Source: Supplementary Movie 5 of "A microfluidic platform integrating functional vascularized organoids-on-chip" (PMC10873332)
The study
The authors trap human spheroids and organoids in a microfluidic chip, in fibrin gel with endothelial cells (HUVECs) and fibroblasts, culture them under pumped flow, and test whether vessels form and connect. Here the tissue is a blood vessel organoid grown from human induced pluripotent stem cells, cultured with GFP-HUVECs.

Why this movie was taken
It is part of the bead tests of the organoid's own vessels. Fluorescent microbeads (1 µm according to the matching figure) were driven through the channel with strong syringe-pump pulses. Raw widefield images. Cyan/blue: beads. Red: organoid vasculature in a stained organoid (probably CD31, an endothelial marker; HUVECs can also carry it). Green: probably the GFP-HUVECs. The organoid was probably fixed before staining; this is not stated for the movie. Two clips, from different areas and focal planes, are shown one after the other. Printed clock in seconds (0.00 in the first frame, 5.18 in the last; it may restart between clips). Printed scale bar 10 µm.

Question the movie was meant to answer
Where do beads sent through the channel go relative to the organoid's vessels, and how do they move?

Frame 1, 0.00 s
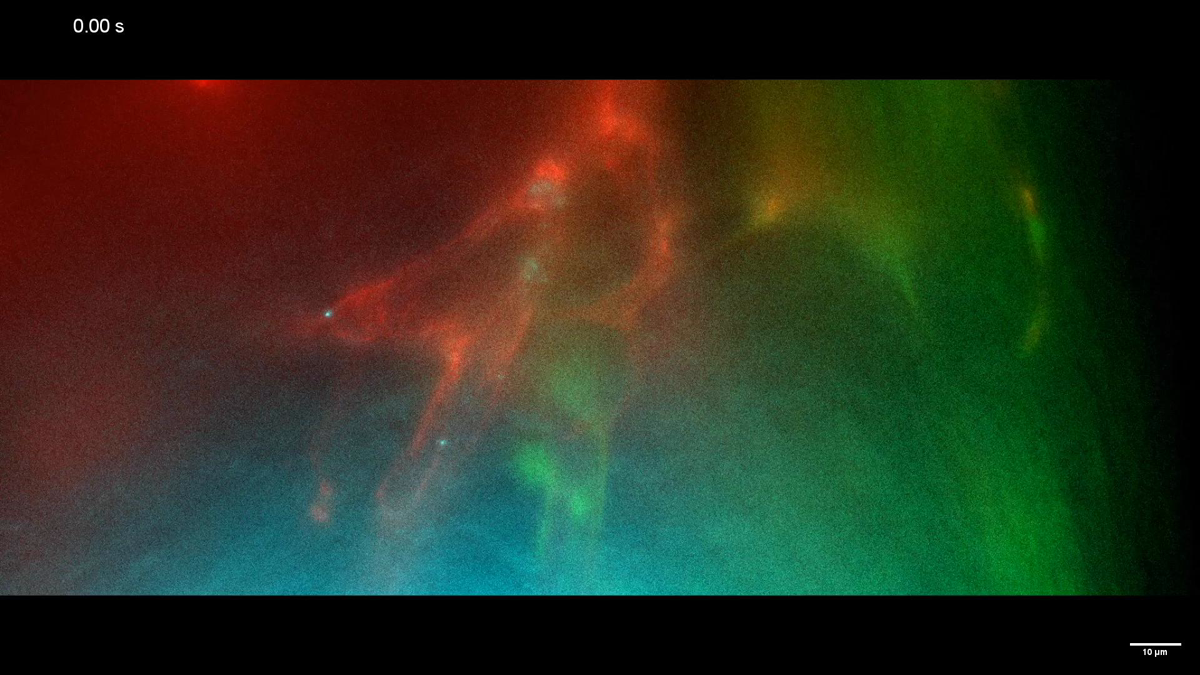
A blood vessel organoid is a self-assembled endothelial network, normally accompanied by mural cells, grown from pluripotent stem cells. Here it sits in fibrin beside GFP-HUVECs and fibroblasts. For the chip to perfuse it, HUVEC vessels fed by the channel must join the organoid's own endothelium so that their lumens become continuous. The beads test that plumbing. At about 1 µm they are too large to cross intact endothelial junctions, yet small enough to travel in a capillary-sized lumen. If the tissue is fixed, as is likely, the vessels cannot constrict or remodel, and pump pulses, lumen geometry and adhesion will set bead motion.

The stained endothelium forms a branched mesh with a rounded loop roughly 20 µm across, and paired walls along descending branches suggest tubes with lumens about 10 µm wide. GFP-bearing cells lie directly beside these branches and farther out along the tissue's edge, where some also carry the stain, as HUVECs could. This closeness permits a connection but does not prove one. Two sharp beads sit at the network's pointed corner and alongside a descending branch, while hazier patches on the mesh may be bead clumps or defocused beads. Widefield blur mixes depths, so one frame cannot show whether any bead is inside a lumen, stuck or moving.

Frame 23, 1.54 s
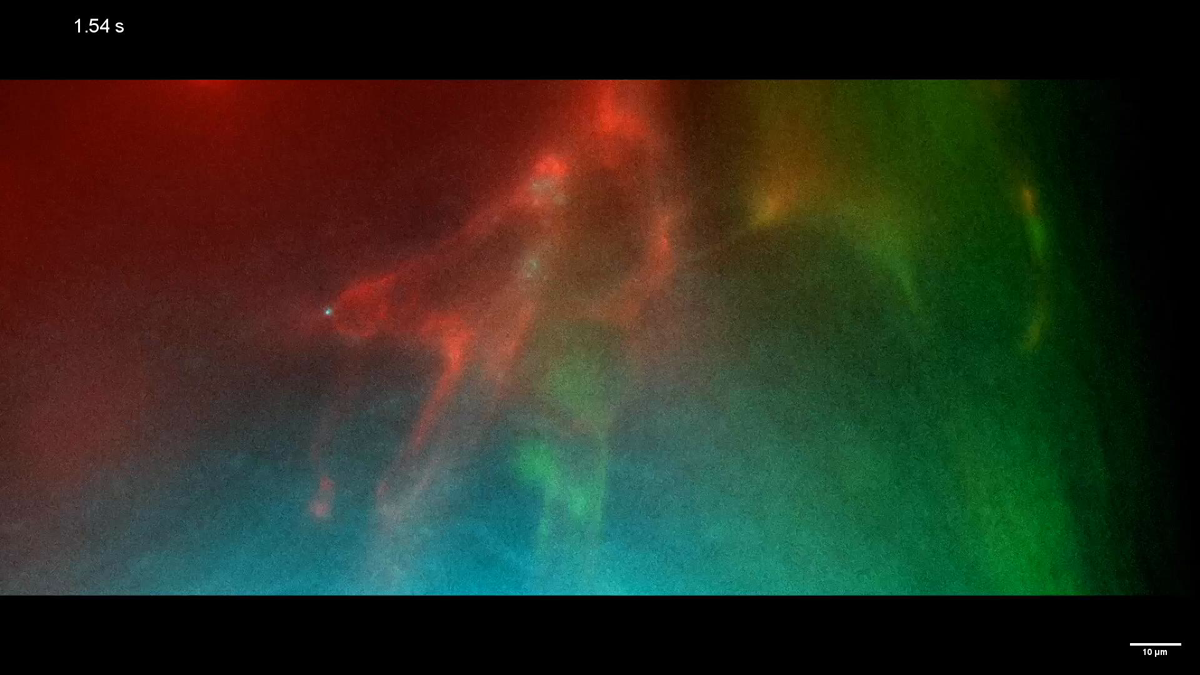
A pump pulse drives one bead along the descending branch, so this branch probably has an open lumen for most of its length. The bead stays between the paired walls until 0.42 s. As the endothelium is pushed toward the main network, it advances about 7 µm by 0.49 s and another 12 µm by 0.56 s. A sharp bead beside the hazy patch on the loop's wall at 0.63 s is probably the same one, about 40 µm from its start after only 0.21 s. That averages 200 µm/s and speeds up along the way. It is then lost, having been carried on or out of focus. A track just above or below the vessel would look alike.

The corner bead shifts by 1–1.5 µm and returns, in step with the endothelium around it, so it is probably stuck or wedged. The hazy patches also stay with the mesh. The same small displacement recurs at about 1.0 and 1.5 s without carrying another sharp bead, which fits elastic strain of gel and tissue under repeated pressure pulses, with no visible vessel remodelling.

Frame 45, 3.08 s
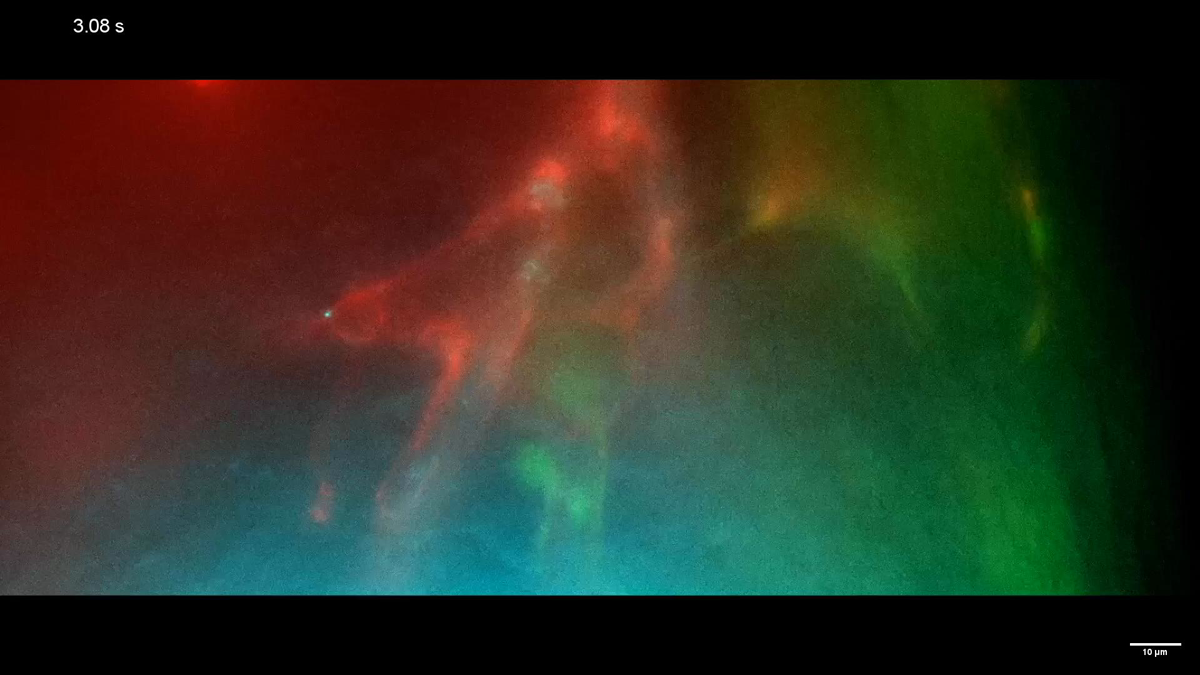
A second bead visits the same descending branch, moving and stopping with the pressure pulses, which strengthens the case that this branch is an open conduit. It enters near the lower end at 2.24 s as one pulse ends, moves about 5 µm by 2.31 s and then holds still between the endothelial walls until 2.66 s. When the next pulse displaces the tissue at 2.73 s, it slips forward about 2 µm and dims. From 2.80 s a blurred bead patch lies about 6 µm beyond the resting place and persists through 3.08 s. The bead has probably moved to another depth in the lumen and paused again. A firmly adherent bead would have stayed put.

A second track also carries beads, along the loop's far wall. A bead appears near the network's apex at 2.17 s. Another lies on the far wall at 2.80 s, with a blurred bead near the apex at 2.87 s; if they are the same, it covered about 16 µm at roughly 230 µm/s. It is unlikely to be the bead from the branch, which at 2.73 s was still some 80 µm away. The corner bead remains in place, so it is still probably lodged.

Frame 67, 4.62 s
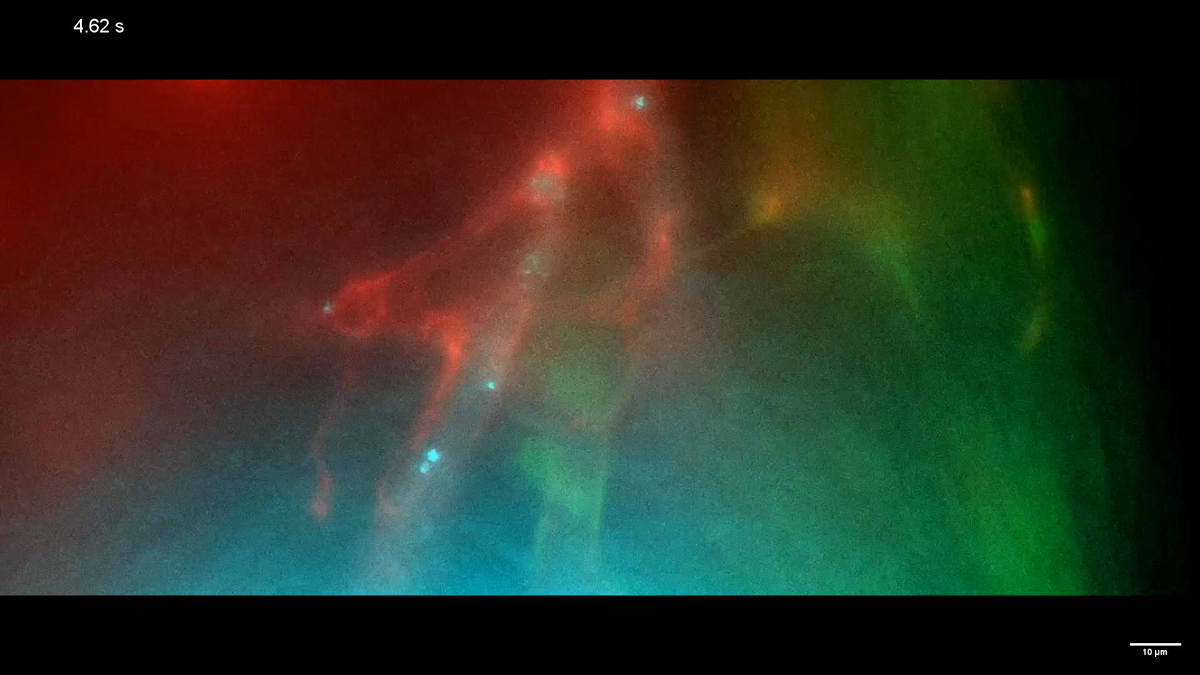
The descending branch now holds several beads at once, which supports the idea that it carries flow, with beads advancing in pulses. As a pulse ends at 3.43–3.50 s, two beads arrive between its walls. They slip back 1–2 µm by 3.85 s. The next pulse carries the lower of these about 20 µm up the branch by 4.13 s, while the upper one is lost from view. A clump with a small neighbour arrives behind it, newly entered from the lower end.

From 4.20 to 4.55 s the clump drifts back about 4 µm, its neighbour about 3 µm and the higher bead just over 1 µm. The endothelium has already returned to rest by 4.20 s, so its local recoil cannot explain this. Fluid probably runs back slowly, as compliant tissue or tubing releases stored pressure. By 4.62 s a new pulse pushes the clump forward 6–7 µm. The neighbour stays 3–4 µm from it, so the two may be travelling together or stuck loosely.

A bead sharp near the network's apex at 4.62 s follows a hazy bead patch on the loop's far wall, which hints at flow along that wall beyond the branch. No sharp bead appears between the nearby GFP-bearing walls, leaving a HUVEC connection unproven.

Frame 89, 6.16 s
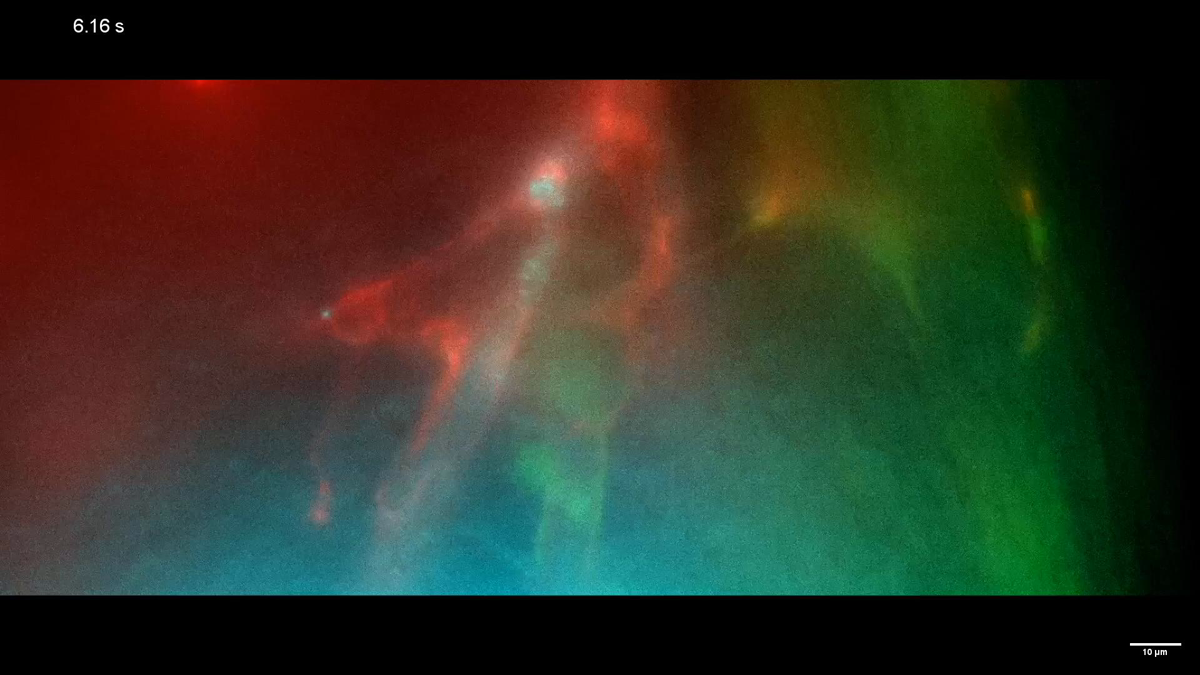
The descending branch now shows the clearest sign yet of a continuous conduit: a bead clump follows its length all the way to the upper junction in two pulses. It moves about 13 µm in the first 0.07 s (some 180 µm/s), has climbed 25 µm by 4.90 s and another 12 µm by 5.11 s, catching up with the bead ahead of it. It then nearly stops until 5.32 s as the endothelium springs back. The next pulse drives it a further 22 µm or so, past the inner patch and into the upper junction by 5.67 s. Smaller beads run ahead of it. The bead signal at the junction then brightens by over a third and stays bright through 6.16 s, so beads have probably lodged there. The lumen behind also stays hazier than before.

The neighbouring GFP-bearing tube carries beads too. In each of the two pulses, at 4.97–5.04 s and 5.39–5.46 s, a bead enters between its walls and advances about 16 µm toward the organoid network, near 220 µm/s, before it is lost. This probably means an open HUVEC lumen, though no bead is seen crossing from it into organoid endothelium.

A blurred bead appears at the branch's lower end at 6.02 s and is then lost. By 6.16 s the endothelium is back at rest.

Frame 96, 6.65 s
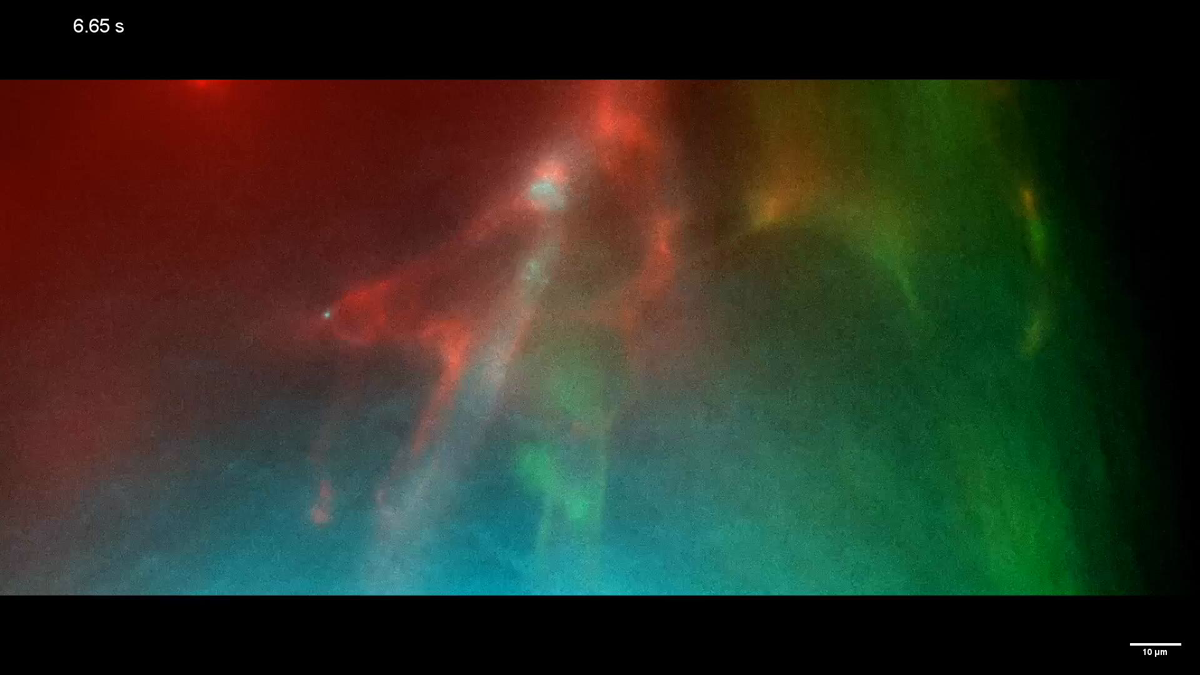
The descending branch stays empty of sharp beads from 6.16 to 6.65 s, so it shows no visible transport in this interval. The endothelium also stays at its resting position throughout, in-plane within about 0.2 µm, so the pump is probably between effective pulses. Without a free bead as tracer, an empty branch cannot tell us whether fluid is still creeping.

The bead-bright patch at the branch's upper junction keeps its place and nearly all its brightness with no pressure pulse to push it. This strengthens the reading that the arriving beads have lodged there, perhaps where the lumen turns, narrows or ends. The corner bead keeps its position against the endothelium, as a trapped bead would, and comes into slightly sharper focus, so the tissue may still be settling in depth after the long preceding push. No bead appears between the GFP-bearing walls, so the HUVEC tube's onward connection remains untested here.

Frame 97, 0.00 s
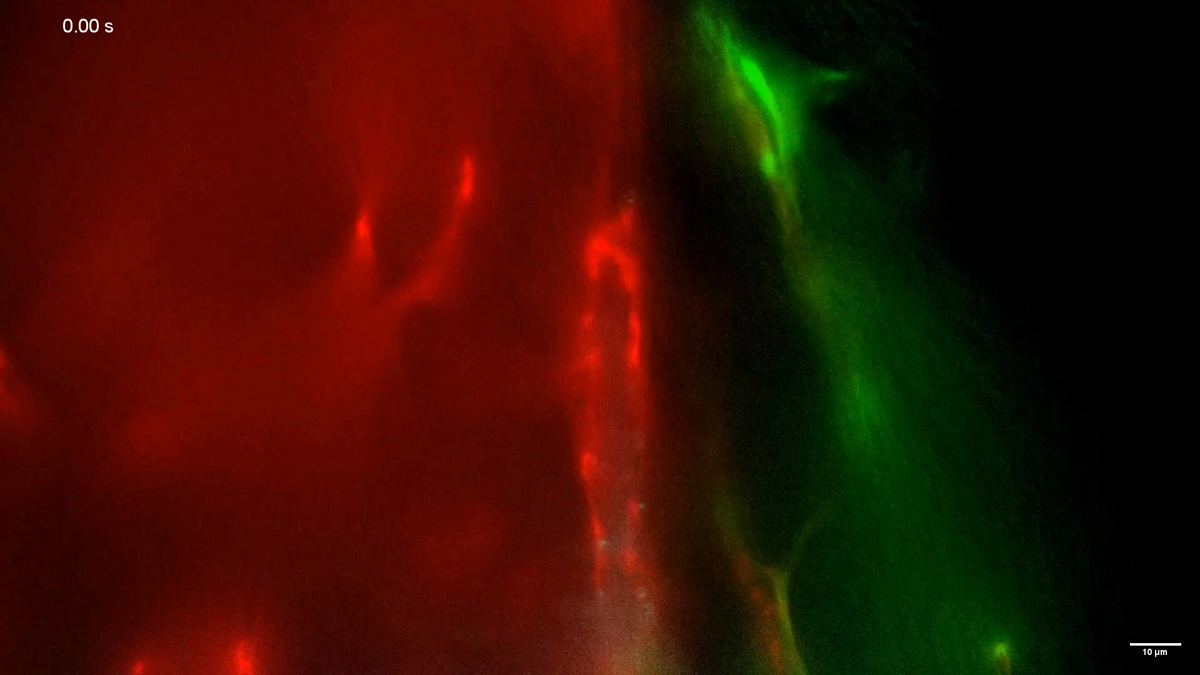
The movie has moved to a second region and its clock has restarted, so the change of scene is not a tissue response. Here a straight endothelial vessel runs just inside the organoid's edge. Its paired stained walls are about 10 µm apart, capillary-sized, and can be followed for roughly 70 µm until they meet in an arch. That arch may be a blind end, or the place where the tube bends or branches out of the focal plane.

Hazy bead signal fills the lower part between the walls and fades toward the arch, suggesting that beads have already entered from that end, although out-of-focus beads at another depth would look similar. A few small specks lie along the lower walls and just beyond the arch; one image cannot show whether they are stuck.

The GFP-bearing cells, some also stained, lie some 25 µm farther out across a dark gap. No joining vessel is visible in this plane, so a HUVEC connection would have to lie elsewhere.

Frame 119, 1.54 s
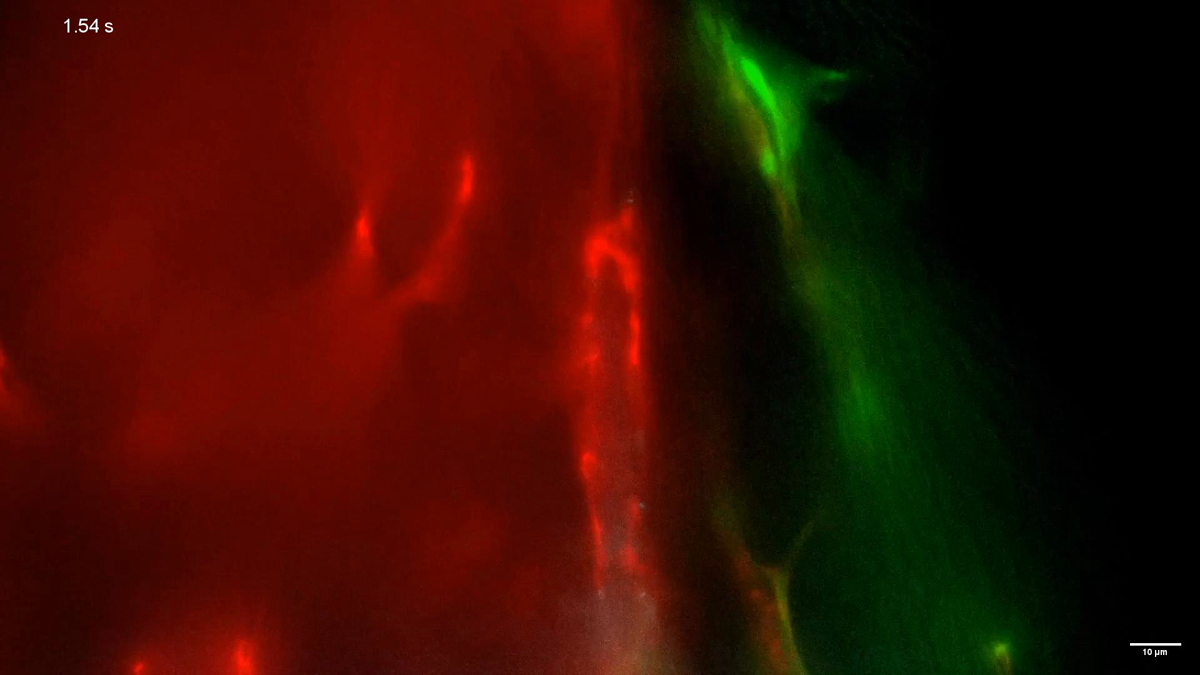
The vessel just inside the organoid's edge carries beads toward its arch, slowly between pulses and in jumps during them, so its lumen is probably open for most of the visible length. A bead resting against the inward wall leaves with a pulse at 0.28–0.35 s. Another enters the lower end at 0.49 s and climbs about 11 µm by 0.84 s, slowing from roughly 60 to 20 µm/s while the endothelium is still. The next pulse apparently throws it about 20 µm forward by 0.91 s and another 30 µm by 0.98 s, some 300–400 µm/s, with a defocused bead beside it that lags behind. By 1.26 s the leader has crept on about 9 µm and the other about 4 µm.

Their discs spread and dim, as expected if the beads move through depth, which favours the arch being a bend out of plane without excluding a blind end. Both are gone by 1.40 s, when another pulse shifts the tissue and a sharp bead appears briefly in the upper half of the vessel. Specks on the outward-facing wall and beyond the arch stay put, probably stuck, and the lower haze persists. No sharp bead appears among the GFP-bearing cells, so where the beads enter remains unknown.

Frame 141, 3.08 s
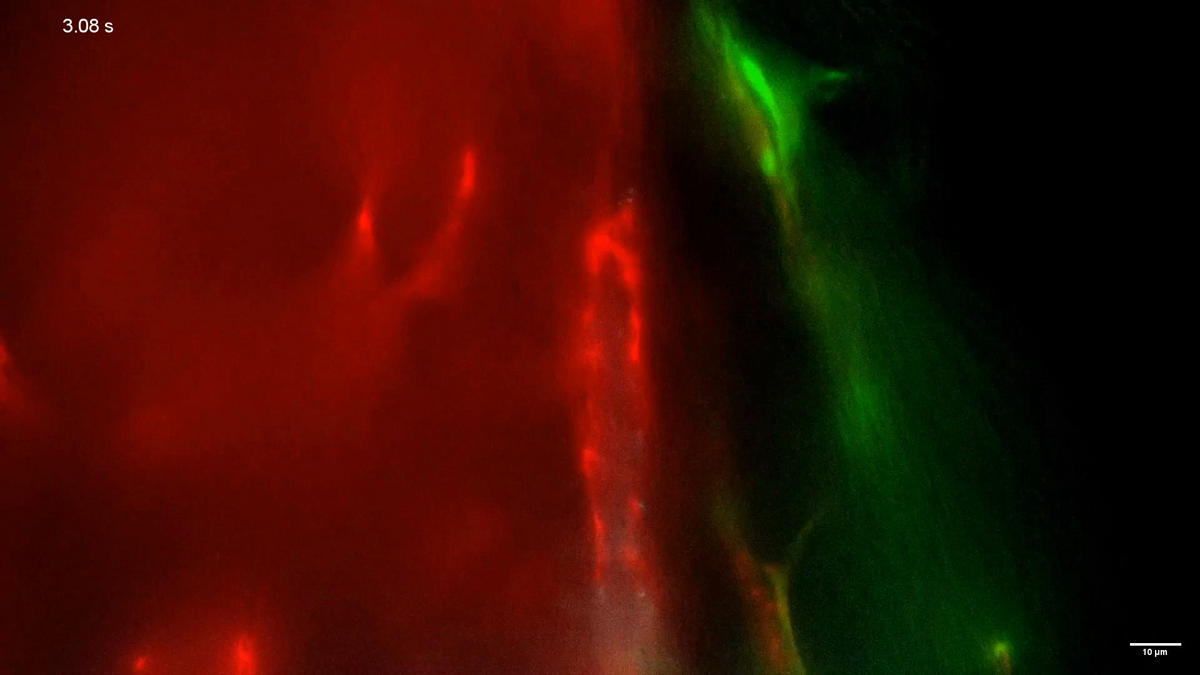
The edge vessel carries no sharp bead in this interval although pressure pulses continue, so the gap reflects a lack of beads in this plane more than a resting pump. The endothelium and its lodged specks are pushed about 1 µm along the vessel axis at 1.8–2.0 s and again at 2.5–2.7 s, and both times spring back, without a sharp bead moving between the walls.

Just after the second push, a bead or beads far out of focus do pass. A very broad, faint disc lies beside and over the lower half at 2.73 s and a smaller, brighter patch over the upper half at 2.80 s. Narrow patches lie near and just beyond the arch at 2.87 s, fading by 3.08 s. If this is one object, it moves toward the arch while rising or sinking toward the focal plane. That would fit a conduit running through depth, but the blur is too wide to place it in this vessel.

The specks on the outward-facing wall and just beyond the arch keep their places relative to the endothelium, supporting the view that they are lodged. By 3.08 s a new pulse has begun to displace them. The lower haze persists, so beads probably remain there. No sharp bead crosses the dark gap to the GFP-bearing cells.

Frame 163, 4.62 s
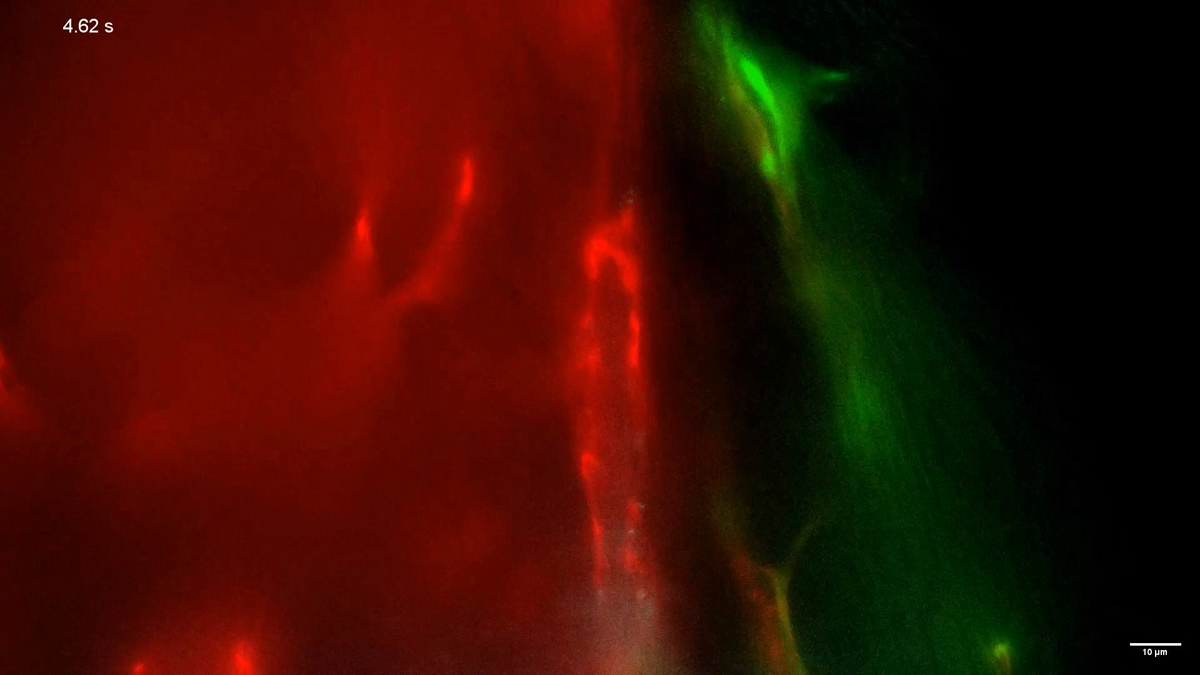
The edge vessel carries beads again, with a bright bead or small clump travelling toward the arch, which strengthens the case for an open lumen in its lower half. A long pulse holds the endothelium about 1 µm forward until 3.43 s. As it springs back, blurred bead signal enters the lower end between the stained walls at 3.57 s. It climbs about 22 µm by 3.85 s (roughly 80 µm/s) and another 13 µm by 4.13 s (about 45 µm/s). A fainter, defocused bead keeps pace nearer the outward wall. The slowing fits pressure decaying after the pulse, although drag near the inward-facing wall could contribute.

The bead is sharp at 3.85 s and spread out at 4.13 s, so it is probably also moving through depth. The next pulse reaches the tissue at 4.13 s, and by 4.20 s the bead is gone. Only a faint patch near the arch could be its continuation.

From 4.48 s a smaller, fainter bead rises from the lower end near the outward wall, covering some 6 µm by 4.62 s although the endothelium is at rest. The specks on the outward-facing wall and beyond the arch keep moving with the endothelium. No bead crosses to the GFP-bearing cells.

